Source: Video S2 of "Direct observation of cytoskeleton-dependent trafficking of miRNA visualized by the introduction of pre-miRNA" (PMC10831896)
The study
The authors microinject fluorescently labelled precursor microRNA (pre-miRNA) into the cytoplasm of living cells and follow single particles by sensitive fluorescence microscopy, to learn how miRNA behaves inside the cell.

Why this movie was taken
It shows miRNA together with one part of the cytoskeleton, in COS7 (monkey) cells without cytoskeleton-disrupting drugs. Red: let-7a-1 miRNA labelled with Cy5, introduced as pre-miRNA and imaged about 60 min after injection. Green: microtubules, labelled with tubulin-GFP; this is an averaged image merged with the red video, so it does not report microtubule movement over time. Yellow is red and green overlapping. Single panel, inclined-sheet (HILO) illumination, 100x objective. Single-particle images were acquired at 20 frames per second (50 ms exposure); the video plays 19 times faster than real time. No clock or scale bar is visible in the frames supplied.

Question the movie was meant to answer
How do single miRNA particles behave in a living cell, and how, if at all, do their positions and movements relate to the microtubules?

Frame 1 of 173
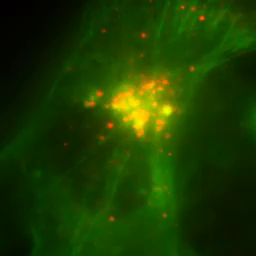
This COS7 cell has been handed extra pre-let-7a-1, a hairpin that Dicer normally cuts in the cytoplasm so that one strand can load into Argonaute and silence matching mRNAs. To find targets, these complexes must move through a crowded cytoplasm, by diffusing, by pausing on structures, or by riding microtubules with dynein or kinesin. Following single Cy5 particles against the tubulin-GFP map should help separate these modes, although Cy5 marks the dye and cannot show whether the RNA is still precursor, Argonaute-loaded or degraded.

About an hour after injection, the let-7a signal is very unevenly shared. Most sits in a dense, lumpy central cluster, while discrete particles of differing brightness are scattered out to the cell's extensions; the brighter ones may carry several RNAs. The cluster probably reflects RNA gathered in juxtanuclear endosomes, lysosomes or RNA granules, perhaps near the microtubule-organizing centre. Its strong overlap with tubulin-GFP is weak evidence for binding, since crowding, out-of-focus light or autofluorescence could produce it too.

Microtubules appear as blurred bundles running into the extensions. Some outlying particles lie on or beside them, others in tubulin-poor cytoplasm, so attachment is not universal. One frame cannot show which particles are moving.

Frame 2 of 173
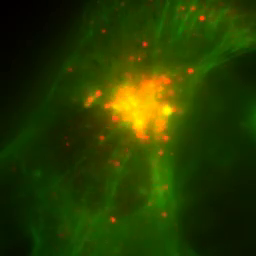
The let-7a particles are already showing different mobilities within one cell. Several outlying particles, including the bright one among the microtubule bundles of the upper extension and one just below the cluster, hold nearly the same place, so they are probably tethered or caged by the surrounding cytoplasm. Others shift: the isolated particle above the cluster appears to have moved about two of its own diameters toward it, and one at the cluster's lower flank also lies closer in, assuming these are the same particles. Inward steps would suit dynein carrying RNA-bearing vesicles or granules along microtubules, but two positions cannot exclude diffusion. Near-stationary particles both beside bundles and in tubulin-poor cytoplasm suggest that visible microtubules are not the only restraint.

The central cluster now looks brighter and more continuous, but so does the rest of the cell: diffuse cytoplasmic let-7a signal rises by roughly a half and most outlying particles brighten too, while the area outside the cell does not. A rise this sudden and cell-wide points to a change in illumination, exposure or video processing, so I would not read it as RNA accumulation. The cluster now reaches the top of the display range, which hides changes inside it.

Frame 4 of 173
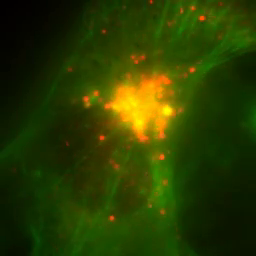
The cell appears to be moving let-7a both ways along one microtubule-rich tract, rather than only drawing it inward. Below the cluster, one particle creeps outward along the tubulin-dense strip, while two farther down the same strip step toward the cluster. Dynein and kinesin pulling vesicles or granules that carry RNA could produce these opposing runs, but the steps are short and confined diffusion along the strip is still possible.

The particle above the cluster keeps going inward, covering most of its path early, then slows beside two others. This run followed by a pause makes transport somewhat more likely than it seemed from two positions, though close approach does not prove docking. Another particle merges with the cluster's lower lobe.

Several let-7a particles barely move, including the bright one in the upper extension, consistent with tethering or caging. A particle at the cluster's lower left flank disappears without a traceable path; it may have left focus, dispersed or bleached, so its loss is not evidence of RNA decay.

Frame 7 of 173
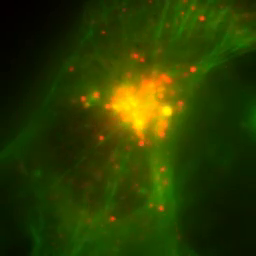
The cell appears to be carrying one let-7a particle outward along the microtubule-rich strip below the cluster. The particle seen creeping earlier now advances at every step, faster after a slow start, while the next particle down the strip stays put and a third drifts slightly inward. Consistent direction with changing speed favours a motor-driven run, probably kinesin pulling an RNA-bearing vesicle or granule, over confined diffusion. The blurred tubulin map cannot show which filament, if any, it uses. Its stationary neighbour shows that lying on the same strip does not ensure movement.

At the cluster's lower lobe, a particle separates and moves slightly outward, so the earlier merger there should not be read as lasting capture. The trio above the cluster stops advancing and rearranges into two resolved spots, which could mean clustering or just overlap below the optical resolution. The bright particle in the upper extension again stays almost fixed, as tethering or caging would predict.

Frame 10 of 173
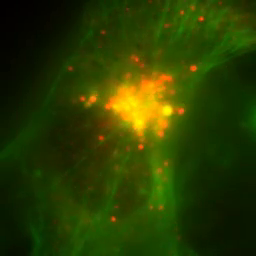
The cell seems to keep let-7a particles in stop-and-go traffic in both directions, rather than steadily filling the central cluster. The group above the cluster resumes its inward drift, so its earlier halt was a pause. The particle released from the lower lobe keeps edging outward at every step and now stands clear. On the cluster's left, another particle slides outward toward two neighbours, moving most in the last step.

On the microtubule-rich strip, the outward traveller is replaced by two spots: one steps back toward the cluster and then stalls, while the other lingers slightly farther out. Two overlapping particles may have separated, or one may have reversed and another come into focus. This weakens my single kinesin-run reading; switching between opposing motors, or diffusion along the strip, fits as well.

Beside the cluster's right edge, a particle lingers, then jumps along the cell margin, if it is the same one. The bright upper particle still hardly moves, consistent with tethering.

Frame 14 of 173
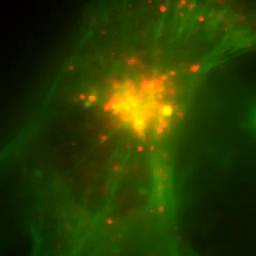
The cell is running let-7a in short bursts that end in stalls. A bright particle enters the upper extension from outside the view, steps inward beside a microtubule bundle, then nearly stops, while the bright one nearby stays fixed. So particles in the same microtubule-rich region need not share a mobility state. A short dynein run followed by tethering fits, though the motor is inferred and two or three positions cannot exclude diffusion.

The central cluster also releases material: at its upper right tip a spot pulls away and stands clear, suggesting part of the cluster is loose RNA-bearing vesicles or granules rather than one solid aggregate. Below it, the particle I described as edging outward continues, then steps back at the end, so its run was not steady. A new neighbour there could have come into focus.

On the tubulin-dense strip, one particle moves inward early, then stalls. The group above the cluster now shifts mostly sideways and blurs together, which weakens my reading of it as inward transport.

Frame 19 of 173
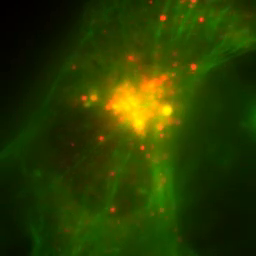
The cell now gives its clearest sign of motor-like let-7a transport: the particle that had nearly stopped in the upper extension pauses one more step, then runs inward along a microtubule bundle at every following step. Its earlier stall was therefore a pause, not lasting capture. Sustained travel parallel to the bundle favours dynein pulling an RNA-bearing vesicle or granule, though the motor and cargo are inferred. The bright neighbour remains fixed, so the whole cell is not drifting.

Below the cluster, two particles near another thin bundle approach each other: the upper one creeps outward, while the lower one edges inward and then jumps. Opposite directions along one tract suit mixed dynein and kinesin activity, but diffusion could explain the slow steps. On the tubulin-dense strip, the lowest bright particle jitters back and forth, as confinement would predict.

At the cluster's upper right tip, the released spot first slips back, then moves clear as a second spot becomes visible, so release there is reversible.

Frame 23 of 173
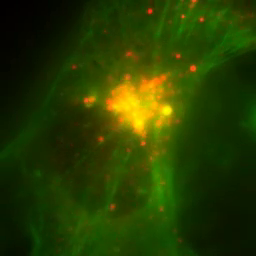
The cell lets its let-7a cargo leave a track as readily as it follows one. The particle that appeared to run inward along the upper bundle pauses, steps sideways off the bundle, stalls again and then jumps outward, if the last bright spot is the same particle. That weakens my reading of sustained dynein transport: the cargo may have detached and diffused, switched motors, or moved onto a filament too faint to see.

At the cluster's upper left edge, a spot grows out and stands clear, so more than one part of the cluster can release material. The particle just below the cluster edges outward, then jumps back toward the lower lobe. On the cluster's left, two spots approach mainly in one step and touch but remain resolved, so fusion is not shown.

Near the lower bundle, the two approaching particles close in further, though the upper one fades, perhaps from defocus or bleaching. Several others stay almost fixed, consistent with tethering or caging.

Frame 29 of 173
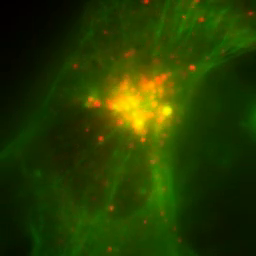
The cell now moves let-7a outward more clearly, with both runs leading away from the central cluster. In the upper extension, one bright particle creeps toward the periphery at nearly every step, while two nearby bright ones stay almost fixed, so cell drift is not the cause. Another appears below the nucleus-like dark zone and runs outward for three steps. Kinesin pulling an RNA-bearing vesicle or granule would fit, but neither particle clearly follows a resolved bundle.

On the cluster's left, the touching pair separates as one particle jumps inward. Its partner then follows, they almost bridge to the cluster, and then they draw back. This looks like brief contact or overlap rather than capture.

The spot released at the upper left edge sinks back into the cluster, and the particle below it goes out briefly, then steadily inward. Exchange with the cluster therefore seems reversible in several places. Two particles on the tubulin-dense strip drift slowly outward together, which could reflect slow transport or shared movement of the surrounding cytoplasm.

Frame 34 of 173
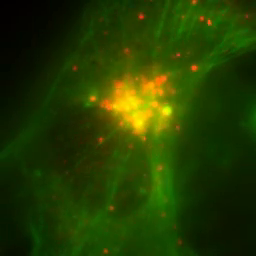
The cell shuttles one let-7a particle back and forth along a single line, a stronger hint of a track than the one-way runs seen so far. It appears to be the bright particle that had just crept out through the upper extension: at the edge of the view it turns round and moves toward the cluster for two steps, returns partway along nearly the same line, pauses, then heads inward again, so its outward creep was only one leg. Dynein and kinesin alternating on one cargo would produce this, although the particle lies beside rather than clearly on a resolved bundle, and confined diffusion could still turn it around.

On the cluster's left, the inner member of the pair leaves its partner, stretches into a short bridge, and ends as a double spot against the cluster edge. The partner stays put, so they were not firmly joined; part of that double spot may have come from the cluster.

Another particle hops onto the tubulin-dense strip, then barely moves, as if captured or caged there. Several outlying particles remain nearly fixed. New spots beside the upper bundles appear only at the end, without traceable paths.

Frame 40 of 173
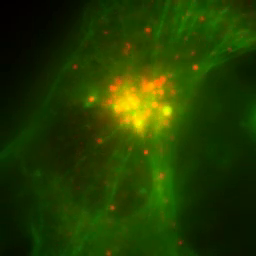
The cell sends back out a let-7a particle that had been resting against the cluster's lower lobe, but its two to-and-fro travellers fail to hold a course. The lobe particle seems to be the same one that had been drifting inward there: it stays a separate spot at the lobe's edge, then moves outward by about three of its own widths with one pause, brightening as it clears. That suits a short kinesin run on an RNA-bearing vesicle or granule, although it heads between bundles rather than clearly along one. Repeated trips by one particle beside the lobe look more like loose association than new release from the cluster.

The upper shuttling particle jumps inward, creeps, drifts inward and sideways, then jumps back outward on a displaced path. This weakens my single-line reading; opposing motors with filament switching, or plain diffusion, now fit about as well.

On the tubulin-dense strip, a particle hops outward once, stalls, then slips partly back, as if caged after a hop. In the upper extension, the neighbour of the near-stationary bright particle disappears; a dimmer spot closer in, possibly the same one, moves inward and stalls.

Let-7a signal is by now slowly falling in the cluster and the diffuse cytoplasm alike, as Cy5 bleaching would predict.

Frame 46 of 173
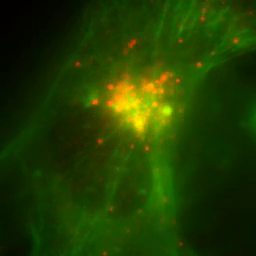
The cell brings its upper shuttling let-7a particle alongside the group above the cluster, but by a crooked route. It moves inward for two steps, the second much longer, jumps partway back, then slides sideways to the group and stops. A motor run, detachment and recapture would produce this sequence, perhaps ending in tethering, but the sharp turns also fit diffusion, and adjacency does not show binding or fusion.

In the upper extension, another particle barely moves for three steps, then bursts outward, brightens and stalls, while the neighbouring bright one stays fixed. This suits a brief kinesin run among the bundles, with the brightening probably due to focus. At the base of that extension, a bright particle that had held still loosens: it shifts outward by about its own width, alongside the bundle there, and settles again.

The lobe-associated particle now creeps back toward the cluster, so its outward run was not sustained. On the cluster's left, a particle swings in, out and in again beside a tubulin-rich patch with little net gain, as confinement predicts. On the tubulin-dense strip, the bright particle dims and is lost, probably by leaving focus or bleaching.

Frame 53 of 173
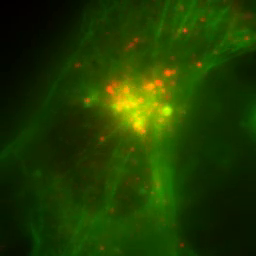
The cell re-collects one let-7a particle while sending others outward, so the cluster again looks like a pool that exchanges with its surroundings. The particle released at the lower lobe jumps back toward it, stalls for two steps, then creeps in until it touches the tip. This suits dynein recapture, but contact does not prove rejoining.

In the upper extension, a particle sits still for several steps, then runs outward beside a microtubule bundle, fast at first and slower at the end. Another nearby also waits, then creeps outward along the lower bundles, while the bright one between it and the cluster stays fixed. Pause-then-run, without whole-cell drift, supports kinesin-driven transport more than plain diffusion, though motor and cargo remain inferred.

The spot beside the cluster's upper right tip jumps outward once and is lost. On the left, the particle at the tubulin-rich patch steps outward, then hovers, consistent with confinement. Spots flicker into the dense strip too abruptly to link into paths.

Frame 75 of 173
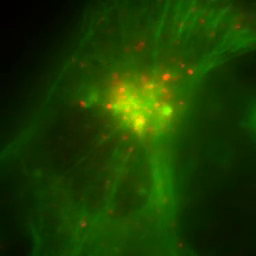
The cell now gives its best evidence that a let-7a particle can move along a fixed line beside microtubules. The particle at the base of the upper extension edges outward, slips inward, goes briefly outward again, then runs inward for several frames and holds. The trips span about three to four of its own widths, yet all fall on one narrow line, with more than ten times as much spread along it as across it, within about 10 degrees of the neighbouring bundle. Dynein and kinesin taking turns on one track would produce this; free diffusion would spread sideways too. The line lies on the bundle's flank, so the exact filament is unseen, and a parallel actin cable or narrow channel could also guide it.

At the cluster's upper right tip, another bright particle creeps inward, then stays fixed, as if caught. The particle that reached the lower lobe lingers, then blends in, supporting rejoining, although focus loss could mimic it. On the left, a particle steps inward and hovers; later a spot lies at the cluster edge and another farther out, so I cannot tell arrival from release.

The cluster's let-7a signal keeps falling, to about half its early level, and diffuse cytoplasmic signal falls with it. That shared decline points to Cy5 bleaching rather than dispersal or RNA decay.

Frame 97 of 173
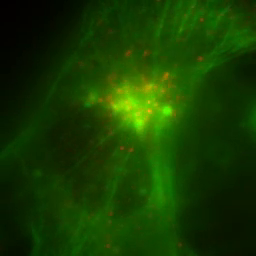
The cell sends back outward the let-7a particle that had travelled inward at the base of the upper extension. It returns over several frames along the same line it came in on, alongside the bundle, then stays close to its outer turning point and only shifts slightly sideways. Retracing one line in both directions fits a cargo switching from dynein to kinesin on one track, followed by tethering, better than free diffusion, though the filament itself is not resolved.

On the cluster's left, one particle slips off the edge and creeps to the tubulin-rich patch, which supports release there. Another skirts that patch in steady steps, neither toward nor away from the cluster, then vanishes. Below the cluster, one particle jumps beside a fixed neighbour, hovers, hops inward and returns. Two particles so close together can thus differ in restraint, as local tethering predicts.

The lower lobe loses about a third of its remaining let-7a signal and several outlying particles dim or disappear. The rest of the cluster and the diffuse cytoplasm lose roughly a tenth to a quarter, so Cy5 bleaching explains much of this and local defocus or rearrangement may add to it. Two sharp spots appear in the cluster's right half, perhaps through refocusing.

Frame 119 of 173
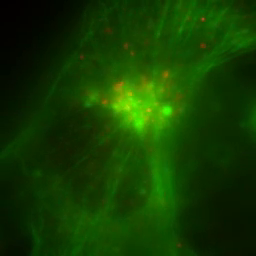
The cell now sends several let-7a particles outward, in bursts that end in stalls. The particle stalled beside the bundles at the base of the upper extension first dips toward the cluster and returns, then moves outward over three successive steps before holding still. Above the cluster, one of a pair runs outward and accelerates midway, then stalls and is lost; its partner makes one outward jump and stops. Kinesin pulling RNA-bearing vesicles or granules would fit, but the first particle leaves the bundle edge, and none clearly follows a resolved filament. Tethering beside those bundles was therefore temporary.

The particle at the cluster's upper right tip stays fixed, supporting capture there, as does the bright one far up the extension. At the upper left, a spot stands out briefly, then rejoins a brighter patch.

Below the cluster, one neighbour vanishes while another spot appears farther out and fades. Nearly all lower particles disappear while upper ones remain sharp, so uneven focus may add to bleaching.

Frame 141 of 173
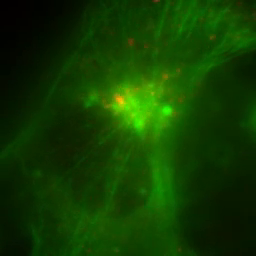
One patch of let-7a shifts deeper into the central cluster even as the cluster as a whole goes on dimming. The patch on its upper left edge stays near the rim at first, then spreads inward along the margin and condenses into a compact, brighter spot deeper in. Dynein gathering RNA-bearing vesicles or granules would fit, but the abrupt late brightening could also be different particles coming into focus. The particle just outside hovers, then smears toward the cluster, suggesting brief contact at most.

Above the cluster, two particles close up into one blurred spot that moves outward, perhaps travelling together, though unresolved overlap is possible. In the upper extension, the particle I last saw holding still gains ground outward but slips back more than once, more like opposing motors or diffusion than a steady kinesin run. The one at the upper right tip drifts slightly inward and returns, so it is loosely confined rather than fixed.

The long-immobile bright particle farther out stays in place but dims away, recovers and dims again. Repeated loss and return at one position suits movement through the focal plane or Cy5 blinking better than departure or permanent bleaching.

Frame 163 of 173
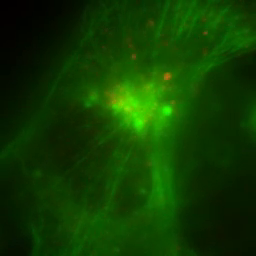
The cell carries one let-7a particle a long way toward the cluster, its longest and straightest run in the movie. It enters at the top of the view and covers about a quarter of the view's width in roughly ten frames, with a path only slightly longer than its net displacement, then stops almost dead, creeps inward, and in the last two frames slips partly back. A straight run ending in a sudden stall is hard to get from diffusion and fits dynein pulling an RNA-bearing vesicle or granule, then detachment or tethering. Part of its route nearly overlaps the line used much earlier by the shuttling particle, as a lasting track would predict. The path runs several particle widths from the nearest resolved bundle, however, so any filament used must be too faint to see.

The compact let-7a spot inside the cluster breaks up almost at once, leaving a sharp spot at the left rim that stays nearly fixed before fading. My earlier reading of gathering therefore described at most a transient, perhaps a focus change.

The particle at the upper right tip stays confined. Its late brightening could be refocusing or overlap with another particle. Another hovers beside the round tubulin-rich spot, suggesting local caging.

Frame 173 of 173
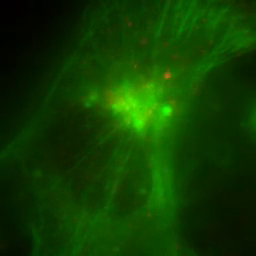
The cell ends the movie with let-7a in mixed states: some particles hop and then lodge, others stay caged. Above the cluster, the particle that had made the long run steps back inward to the place it had just left, brightening as it arrives, then stays almost fixed there and fades. Its slip outward was thus a brief excursion, consistent with a loose tether where the run ended, followed by bleaching or defocus. Farther out, another hovers, then jumps inward and keeps going with shorter steps, dimming at the end. Dynein pulling an RNA-bearing vesicle or granule would fit, but it follows no resolved bundle and diffusion remains possible.

The particle at the upper right tip swings outward while dim, then returns bright to almost its starting place. That supports a loose tether or cage, and suggests its brightness changes partly reflect focus rather than merging RNA. The one beside the round tubulin-rich spot hardly moves.

Across the movie, let-7a is locally restrained, intermittently mobile and reversibly associated with the cluster. Narrow back-and-forth travel parallel to one bundle and one long straight run favour microtubule transport for a minority of particles, but the averaged tubulin map cannot prove it.

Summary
About an hour after pre-let-7a-1 injection, this COS7 cell holds most let-7a signal in a pool where microtubule bundles seem to converge, with discrete particles scattered into its extensions (frame 1). No clock is visible, so I time events by frame; 19-fold playback suggests a few minutes in total, but that is a guess. Throughout, particles hopped, ran briefly inward or outward, stalled and reversed, while neighbours stayed nearly fixed. Spots left and apparently rejoined the pool at several edges (frames 7–75); below its lower lobe, this was largely one particle going out and in repeatedly (frames 7–49). A bright particle at the base of the upper extension loosened around frames 40–46, then travelled in and out along one line beside a bundle until about frame 83. Another made one long, straight inward run (frames 141–151). Cy5 signal fell smoothly from about frame 15, to roughly half its early level in the pool by frame 75 and a fifth by the end. Diffuse cytoplasm declined too, so bleaching is the main explanation. The jump between frames 1 and 2 was cell-wide and probably not biological.

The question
The movie answers this partly. It clearly shows that let-7a particles differ in mobility and that some switch between restraint and movement (frames 14–34, 40–83, 101–119). Some lie on or beside bundles, others in tubulin-poor cytoplasm, so visible microtubules are not the only restraint. The best link to microtubules is the particle at the base of the upper extension: in frames 53–75 its motion spread more than ten times farther along its line than across it, within about 10 degrees of the adjacent bundle. The longest run (frames 141–151) was almost straight but followed no resolved bundle, and the run beside the upper bundle by frame 19 ended in a sideways departure. Most other movement looks confined or hopping. Viral RNA–protein particles in other cells behave similarly, mostly hopping between traps with only rare directed runs (PMC7326962). Microtubule transport of a minority is therefore likely but unproven, because the averaged tubulin image cannot show simultaneous filament contact.

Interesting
1. The let-7a pool exchanges particles at its edges (frames 14, 29, 53). It could be clustered endosomes, lysosomes or RNA granules near the microtubule-organizing centre; in axons, RNA granules associate with motile Rab7a endosomes (PMC6333918). I am moderately sure of exchange, unsure of identity. Co-image LAMP1, Rab7, AGO2 or DCP1 and pericentrin; photoactivate dye-labelled RNA in the pool. An uninjected cell would test autofluorescence.

2. A particle can switch from caged to line-bound travel and back (frames 40–83), and two particles more than 100 frames apart partly shared one route in the upper cytoplasm (frames 31–37 and 145–148). A persistent but unresolved filament could explain both. I am fairly sure of the motion, not its cause. Track at full rate with simultaneous tubulin and actin imaging, then compare nocodazole, latrunculin and dynein inhibition.

3. One particle at the pool's upper right tip persists from about frame 44 to the end, keeping roughly half its brightness while most signal fades. It could carry many RNAs or sit in a protected compartment. Confidence is low, because focus changes and replacement are possible. Count bleaching steps in three dimensions and use two-colour end-labelled RNA to test integrity.

